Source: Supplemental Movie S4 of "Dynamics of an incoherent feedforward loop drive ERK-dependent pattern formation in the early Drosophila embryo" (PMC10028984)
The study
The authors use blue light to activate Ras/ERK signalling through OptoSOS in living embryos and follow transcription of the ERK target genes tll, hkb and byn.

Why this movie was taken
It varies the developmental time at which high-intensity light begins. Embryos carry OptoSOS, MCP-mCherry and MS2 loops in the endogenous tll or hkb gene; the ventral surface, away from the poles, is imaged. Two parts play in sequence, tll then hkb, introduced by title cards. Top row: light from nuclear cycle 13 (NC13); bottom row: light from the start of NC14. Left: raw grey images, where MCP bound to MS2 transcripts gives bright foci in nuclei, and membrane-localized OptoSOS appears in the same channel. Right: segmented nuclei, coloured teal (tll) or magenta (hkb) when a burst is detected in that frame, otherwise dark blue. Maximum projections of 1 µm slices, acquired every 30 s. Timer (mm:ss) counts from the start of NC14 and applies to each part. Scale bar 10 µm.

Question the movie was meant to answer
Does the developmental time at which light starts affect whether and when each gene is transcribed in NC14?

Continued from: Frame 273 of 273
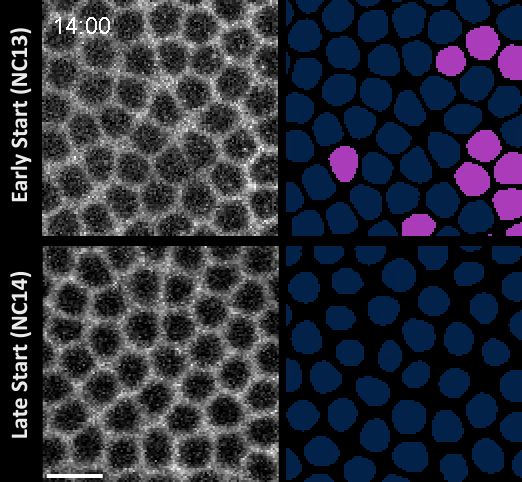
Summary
OptoSOS recruits SOS to the membrane in blue light, activating Ras/ERK; from other work, ERK relieves Capicua repression of tll and hkb. MS2 foci report nascent transcription as nuclei re-form after mitosis 13.

With NC13 light, about two-thirds of segmented nuclei transcribed tll by 2:00. Activity peaked near 33 of 41 around 5:00, declined from about 6:00 and ended by 11:30. With NC14 light, tll spread from 3:30, reached about 37 of 46 nuclei by 4:30, declined from 7:30 and ended by 13:30, its last 90 s resting on one nucleus. Individual nuclei switched on and off throughout.

With NC13 light, hkb activity rose from two nuclei at 1:00 to about 31 of 48 at 4:00, then fell slowly to about nine of 50 at 14:00. With NC14 light, hkb was almost absent: there were isolated calls, including one nucleus at 7:00–7:30, then silence from 8:00. The masks in this panel do not line up with its grey image, so those calls cannot be checked against foci; the grey image itself shows no sustained foci, which supports the silence independently.

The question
The movie answers this partly. The start time clearly changes both genes' behaviour in these embryos. For tll, NC14 light delays onset by one and a half to two minutes and decline by slightly less, but still recruits most nuclei (frames 61, 70, 76 and 100–141). For hkb, NC14 light nearly abolishes the response through 14:00, whereas NC13 light activates it early and keeps it on (frames 204, 213, 231 and 273).

It does not show that developmental time is the cause. Earlier light also means longer exposure and ERK input before mitosis, ERK activity is not measured, and each condition shows one embryo per gene. A closing hkb competence window is likely, not proven.

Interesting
1. tll shuts off while hkb continues, and OptoSOS still outlines nuclei ever more strongly in the early-start tll embryo. This could mean tll-specific repression, perhaps by an ERK-induced factor. Confidence is moderate for the timing, low for the mechanism. Test: image both genes and an ERK reporter in one embryo, then remove candidate repressors.

2. Early-start nuclei transcribe tll within about two minutes of NC14 onset, as though a permissive state survived mitosis. Persisting ERK activity could suffice instead. Confidence is moderate. Test: end light before mitosis 13 while imaging Capicua and ERK, and compare with NC14 light matched for duration.

3. Late hkb responders cluster on one side of the early-start embryo, including three neighbours on at every sampled time point from 9:30 to 12:00. Local ERK or repressor levels may differ, but focus or membrane signal miscounted as foci could mimic this. Confidence is low. Test: image replicates with a separate membrane colour, a nuclear marker and an ERK reporter.

